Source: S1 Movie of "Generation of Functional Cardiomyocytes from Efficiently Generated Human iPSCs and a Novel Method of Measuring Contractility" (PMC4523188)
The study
The authors reprogram human skin fibroblasts and umbilical vein endothelial cells into iPSCs with plasmid DNA and mRNA, differentiate these towards cardiomyocytes with a GSK inhibitor followed by a Wnt inhibitor, and measure movement in the cultures from video by frame-to-frame image cross-correlation (particle image velocimetry, PIV).

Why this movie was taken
It is the recording used for standardizing the PIV analysis. It shows one field of a culture put through cardiomyocyte differentiation; the text indicates the iPSCs came from skin fibroblasts. There is no fluorescent marker or dye: contrast is transmitted light (the methods give phase contrast or bright field, 5x or 10x objective, without saying which was used here). Single panel. The stated recording rate is 10 frames per second, but the file contains many repeated frames, so its real timing is uncertain. Culture age is not stated; there is no printed clock or scale bar.

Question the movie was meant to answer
Is there movement in the culture, where in the field does it occur, and how is it patterned in time?

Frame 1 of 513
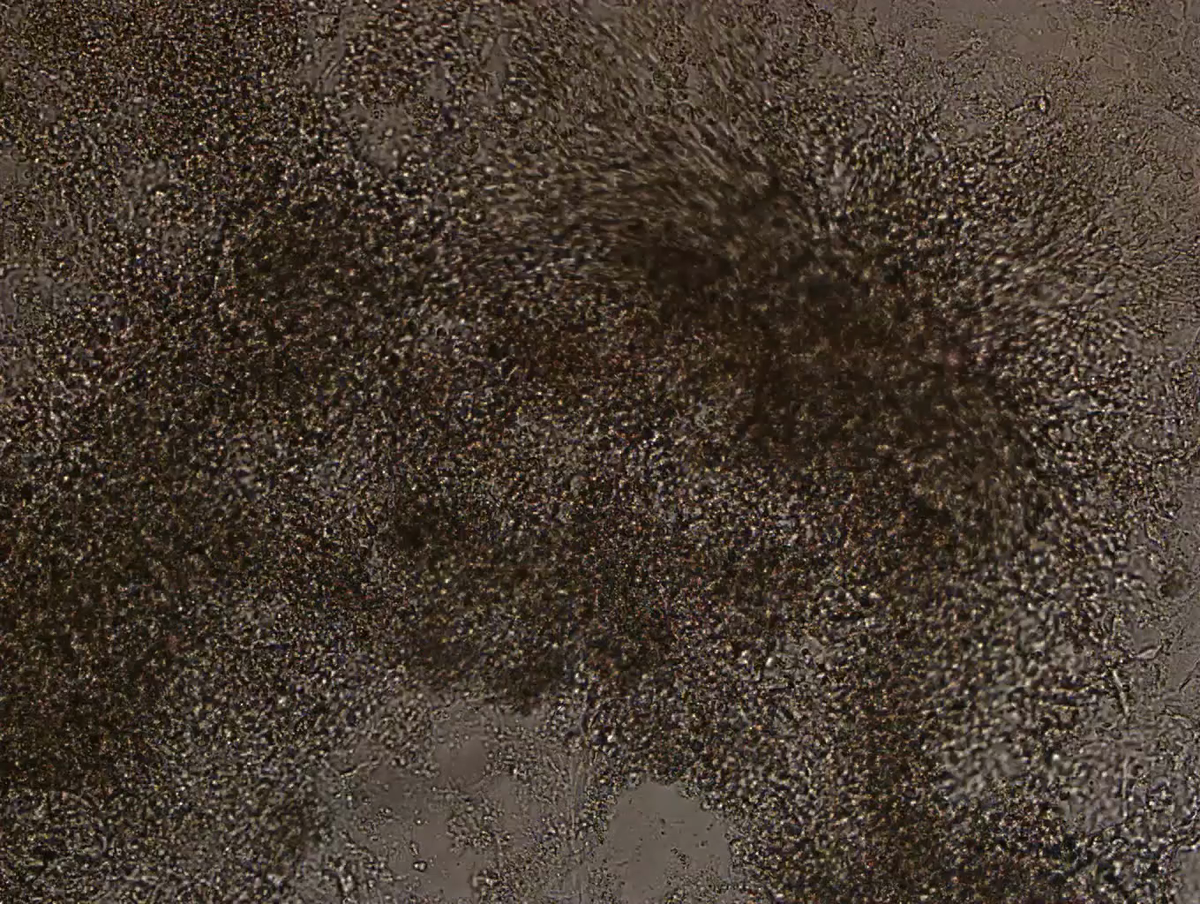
The culture is a dense, multilayered sheet of cells derived from human iPSCs and steered toward the heart lineage. GSK inhibition first activates Wnt signalling to induce mesoderm, and Wnt inhibition then favours cardiac fate. Such cultures are usually mixed, with cardiomyocytes among fibroblast-like and other non-muscle cells, and without a marker I cannot tell which cells here are which.

The cells have piled into thick ridges that let little light through, thinning to a loose layer and to nearly cell-free gaps. Along one flank of the thickest ridge the texture is drawn into streaks that fan outward from the ridge, while the rest of the sheet is granular. The streaks are probably cells smeared by movement along the line of pull, so that flank may already be contracting as the recording opens.

In iPSC-cardiomyocytes generally, calcium entry through L-type channels and release from the sarcoplasmic reticulum both feed the calcium transient, and the SERCA pump takes calcium back up (PMC3069979). Myosin pulls on actin while calcium is high. Gap junctions pass the excitation on, so coupled cells shorten together and drag passive neighbours with them. PIV will therefore map tissue displacement, which need not coincide with the contracting cells.

If that flank is moving, this frame is a poor resting reference. Rhythmic, recoiling displacement would indicate beating, whereas uniform shift of the whole field would suggest stage or fluid motion.

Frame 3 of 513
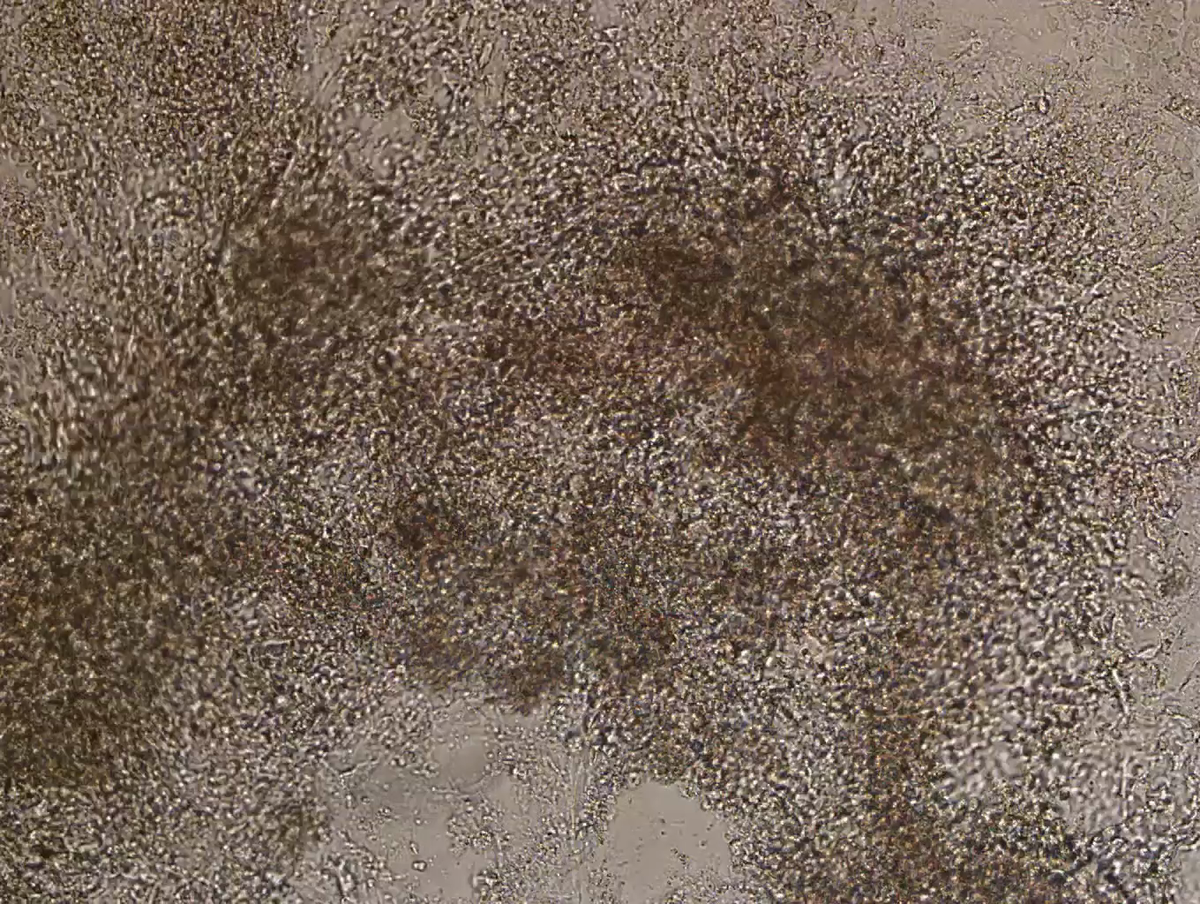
Contractile tissue is shortening in two places, one just after the other, as expected of cardiomyocytes pulling on the sheet around them. The flank and the far edge of the thickest ridge move toward its core between frames 1 and 2 and stop there. One frame later, cells around the ridge on the opposite side of the field move toward that ridge from its outer flank, its end and the side facing the thick ridge, smearing into streaks that radiate from it.

That convergence points to contraction within the opposite ridge itself. If the thick ridge were simply dragging it, all sides would shift the same way.

The gaps and their sharp borders stayed in place, so stage drift cannot explain this. The overall brightening is an exposure change, not thinning tissue.

The sequence could be excitation spreading through gap junctions from one ridge to the other, or two independent pacemaking foci firing close together; repeated beats with a fixed order and delay would favour coupling. The uncertain frame timing rules out a conduction speed.

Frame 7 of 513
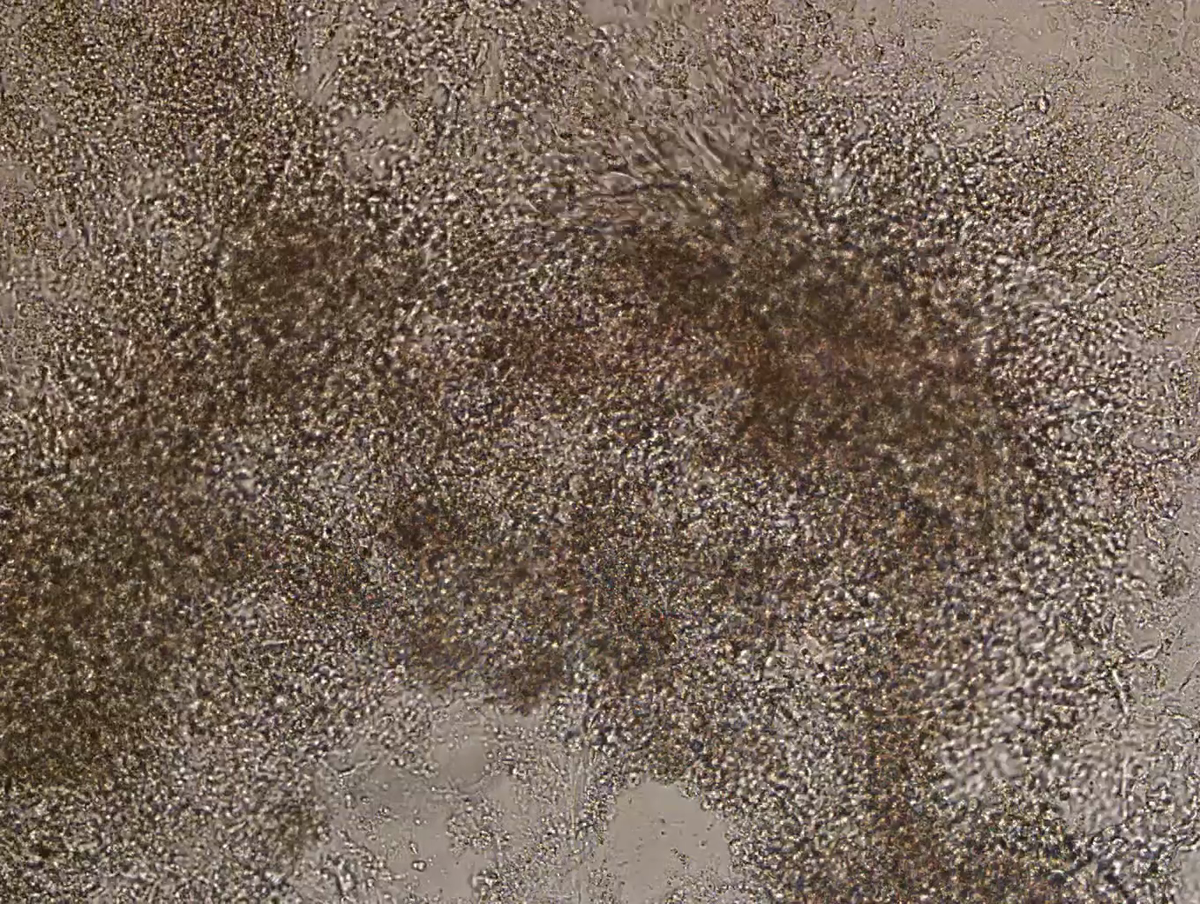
The thick ridge is letting go: its cardiomyocytes are probably relaxing after holding their shortening for a few frames. From frame 3 to frame 6 the cells on its flank and far edge stayed drawn in and nearly still, which is why the sheet looked quiet. At frame 7 both margins start back outward, away from the core, and the flank smears into streaks along the same axis it was pulled on.

The quiet was therefore a held contraction, not a rest, and this is the return stroke of the same beat rather than a second one. In cardiomyocytes generally, force lasts while calcium stays high and falls as calcium is pumped back into the sarcoplasmic reticulum or exported. The stretched surroundings then spring back, which suits an outward recoil that begins within one or two frames.

The dense core barely shifts in either direction, so displacement builds up toward the thinner, perhaps passive margin.

The opposite ridge is still drawn in. If it activated later, it should also release later.

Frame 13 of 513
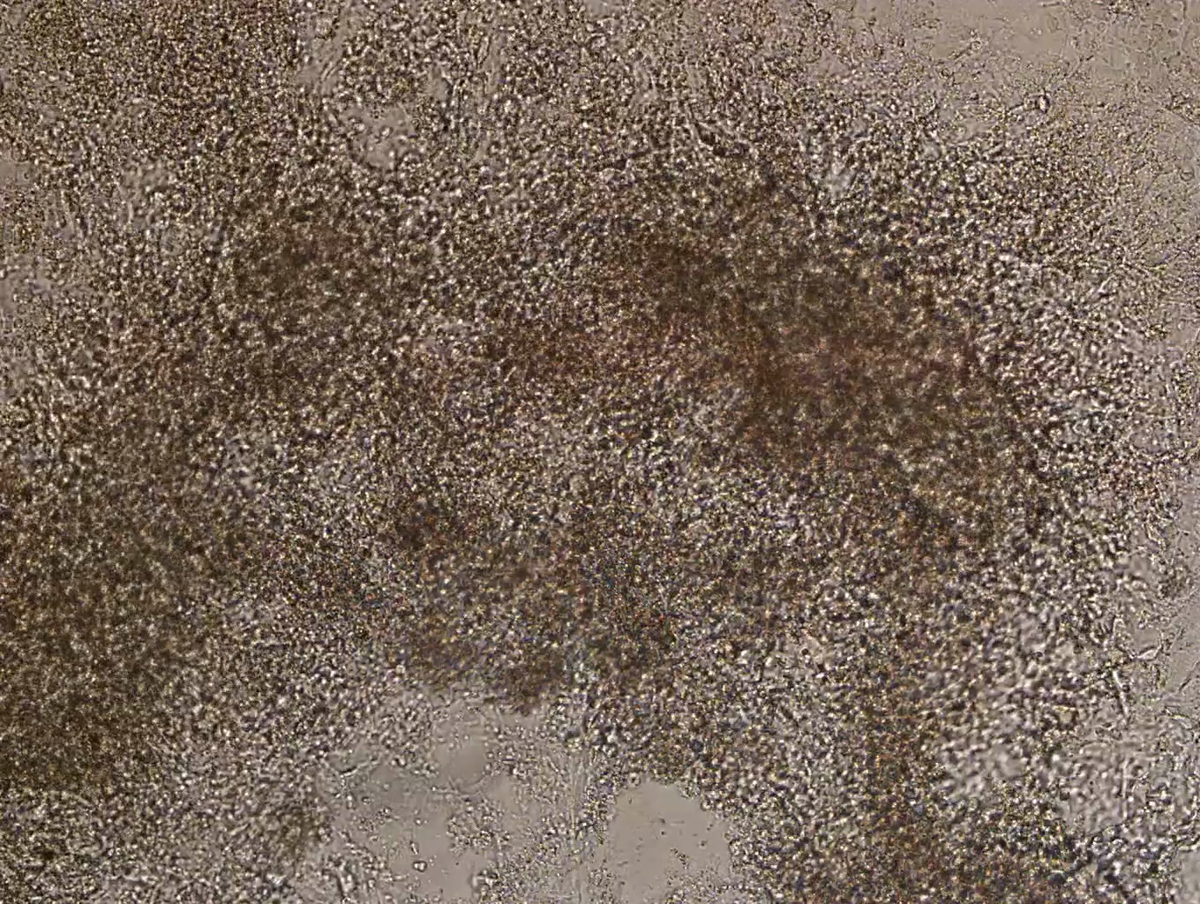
The opposite ridge has now relaxed after the thick ridge, completing one beat in the same order in which it began. The thick ridge's margins finish most of their outward return by frame 9. Only around frame 10 do cells around the opposite ridge smear into streaks again, now moving away from it on all sides, and by frame 13 they are almost back.

The opposite ridge released about three frames after the thick one but contracted only one to two frames after it, so its cardiomyocytes seem to stay shortened slightly longer. A longer action potential, slower calcium removal or a different mechanical load could each do this.

As the thick ridge let go, the edge of the opposite ridge facing it slid a little further inward. The two ridges had therefore been pulling against each other through the tissue between them, and losing one pull let the other shorten more.

Excitation may still reach the second region by conduction, with two independent foci as the alternative. One beat cannot separate these.

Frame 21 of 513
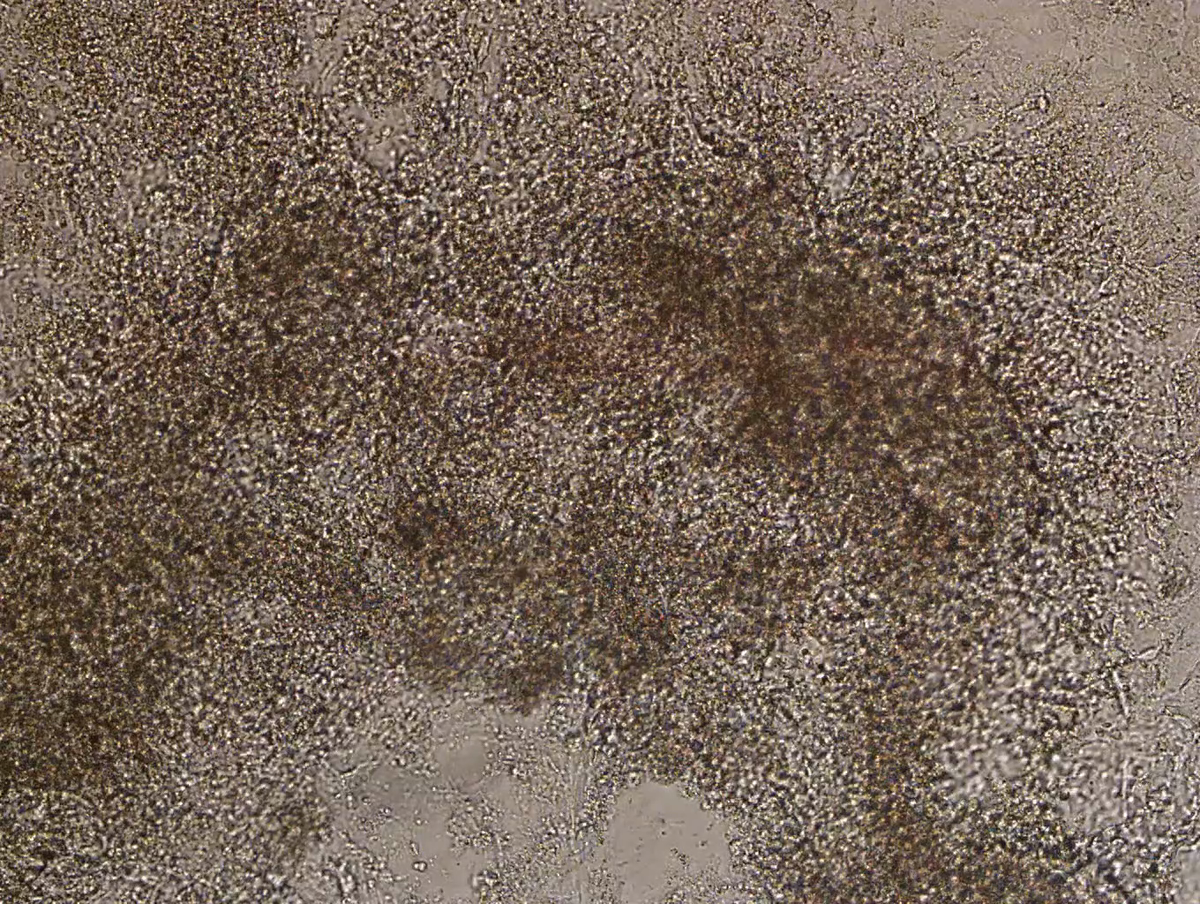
The culture is at rest, with both contractile regions relaxed together. The last of the opposite ridge's return, under a tenth of its excursion by now, dies away, and cells stay compact and granular along the thick ridge's flank and beside the opposite ridge. The gap borders have held throughout.

This stillness differs from the one after frame 3. Then the tissue was held inward; now it has sprung back outward and stays there, so this is diastole rather than sustained shortening.

In iPSC-cardiomyocytes generally, calcium is returned to the sarcoplasmic reticulum or exported during rest, while pacemaking cells drift back toward threshold. That is probably under way here, but transmitted light shows only the mechanical quiet.

The shared silence fits a linked system, although a single pause cannot exclude two independent foci. Which region moves first next, and by how much, will test the link.

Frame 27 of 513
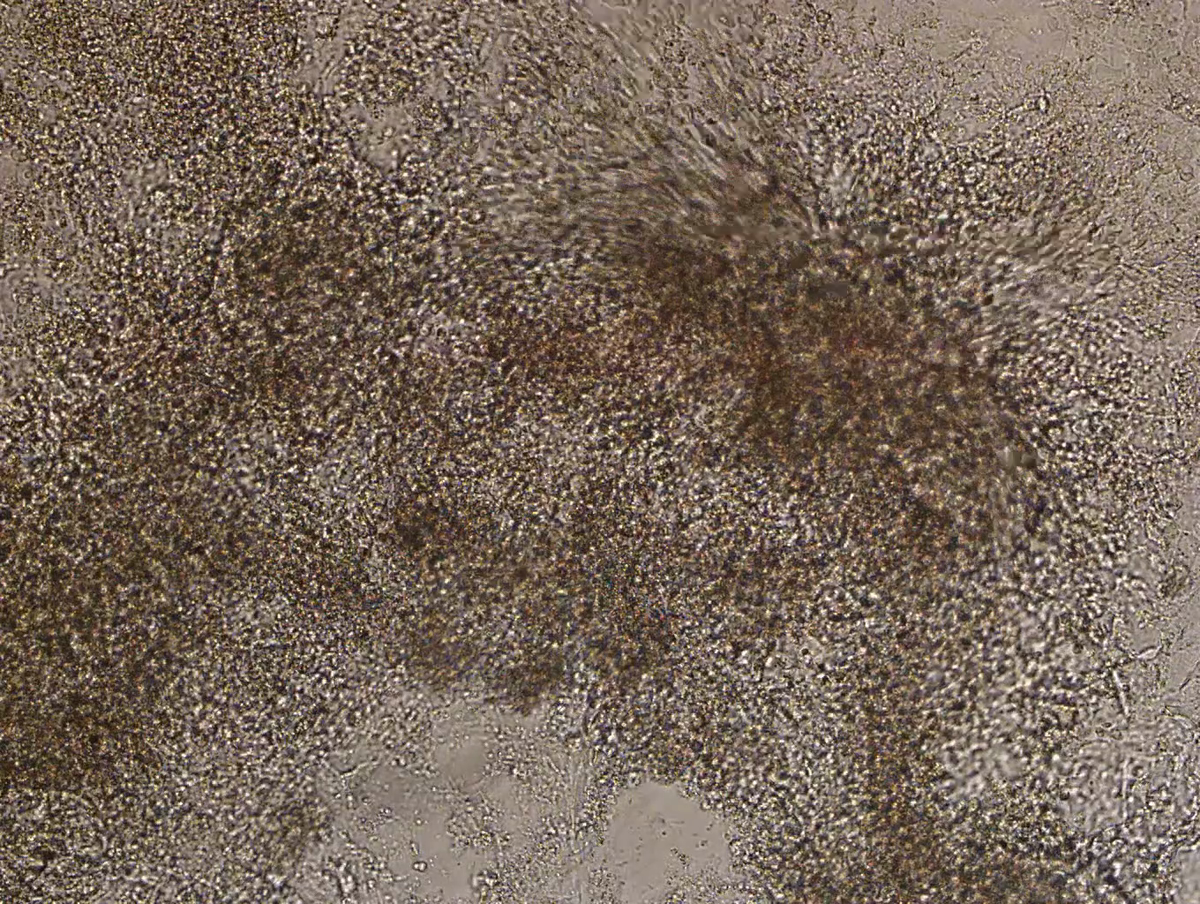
The thick ridge has ended the rest and again contracts first, supporting it as the earlier-activated region. Its cells stayed still through frame 26, then within one frame step its flank and far edge started toward the dense core and smeared into streaks. The core barely moves, consistent with contractile tissue there pulling in its surroundings.

This is the second beat, about 26 frames after the one already under way in the first frame.

The opposite ridge has not contracted, but the pull reaches it. The tissue between the ridges and the opposite ridge's near edge are both tugged slightly toward the thick ridge. That passive stretch arrives before the opposite ridge shortens, so stretch as well as conducted excitation is a possible cue for it.

If the order is fixed, the opposite ridge should shorten within the next frame or two, against the direction of this pull.

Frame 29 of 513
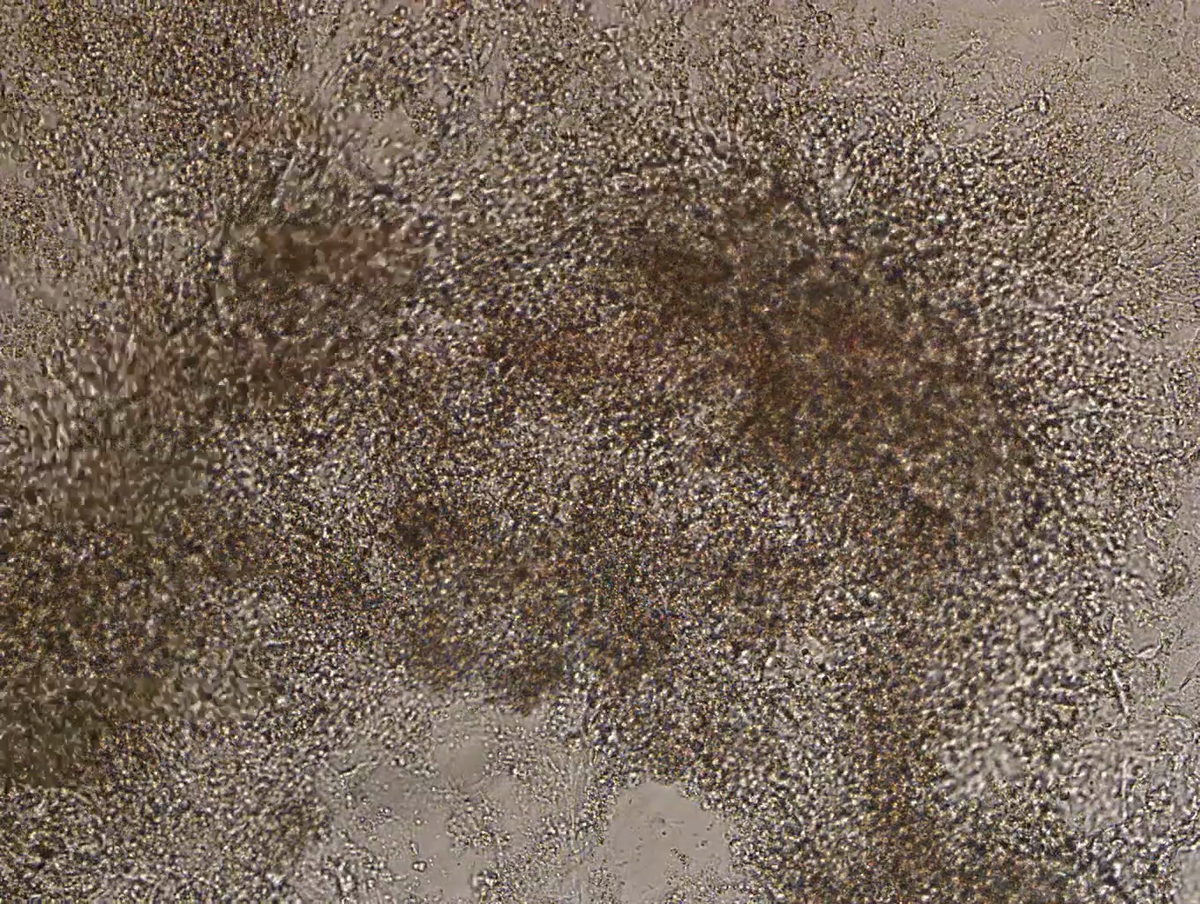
The opposite ridge has followed the thick ridge again, one to two frames later, so the order now holds across two beats. That makes conduction between them, or a shared pacemaker, more likely than two independent foci.

The thick ridge completes most of its shortening by frame 28. At frame 29 cells stream toward the opposite ridge from its outer flank, its end and its near side, smearing into streaks. The near side reverses to do so: it had been stretched toward the thick ridge, and now moves away from it. Passive drag would carry it the other way, so the opposite ridge probably contains its own contracting cardiomyocytes.

The tissue bridging the two ridges is caught between them. It is first drawn toward the thick ridge and then hauled back as the opposite ridge shortens, most clearly along the side above the dense middle of the sheet. The ridges are therefore mechanically connected, and the second pull overlaps the first.

Both regions should now hold, then recoil in the same order.

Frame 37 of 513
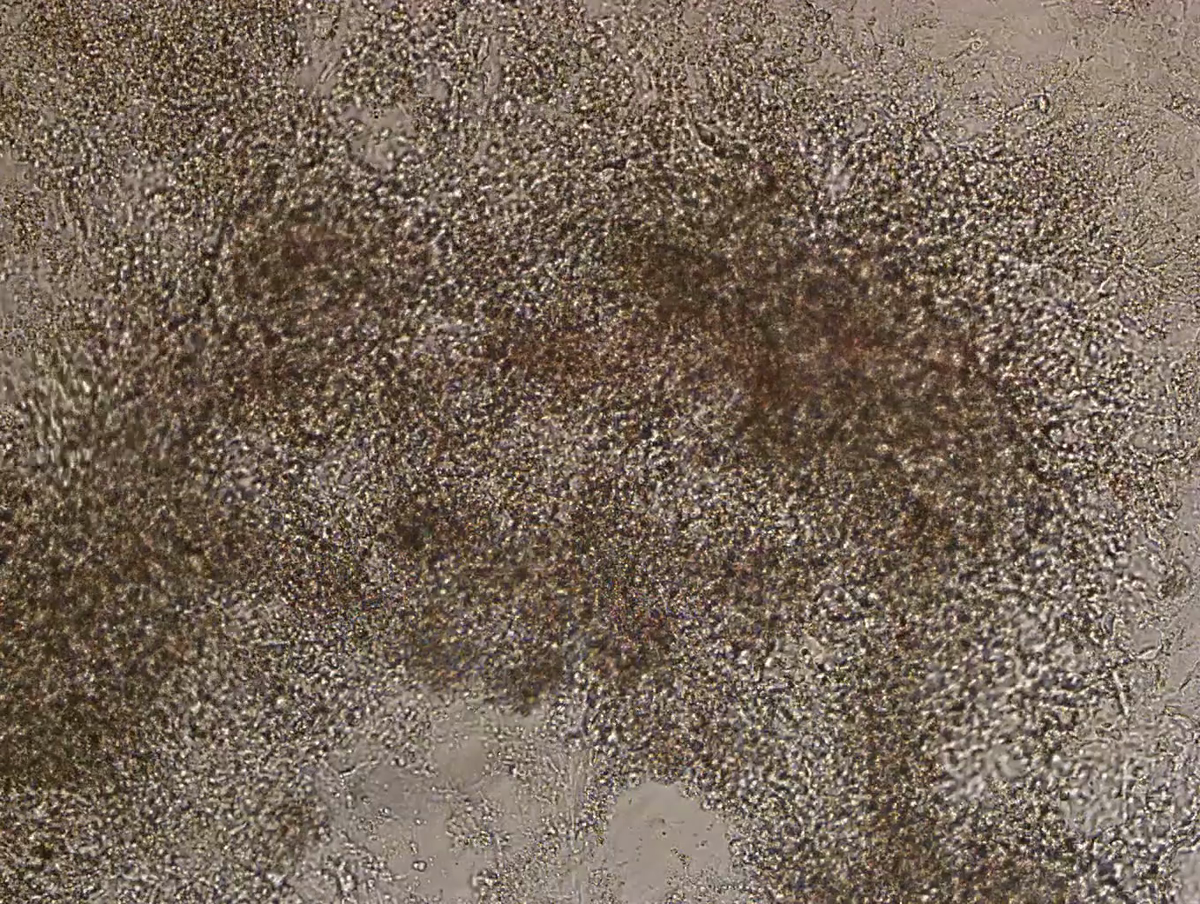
Both ridges have held their shortening and are now relaxing in the order they contracted: the thick ridge has let go and the opposite ridge is still returning. From about frame 30 to 32 both stayed drawn in and the sheet looked still. At frame 33 the thick ridge's flank and far edge streamed outward along the same fan of streaks, and by frame 36 that flank was granular. Only then did cells stream away from the opposite ridge, where streaks are lingering on the outer flank.

The two movements of each region are thus the shortening and the return of one contraction, with tissue going in and then out, not two beats. The still interval between them is held shortening rather than rest.

The thick ridge stays shortened for about six frames and the opposite ridge for about eight, so the lag between them grows from about one and a half frames at onset to about three at release. As the thick ridge let go, the bridging tissue swung further toward the opposite ridge before recoiling.

With beats roughly 26 frames apart, a shared rest should follow until about frame 53.

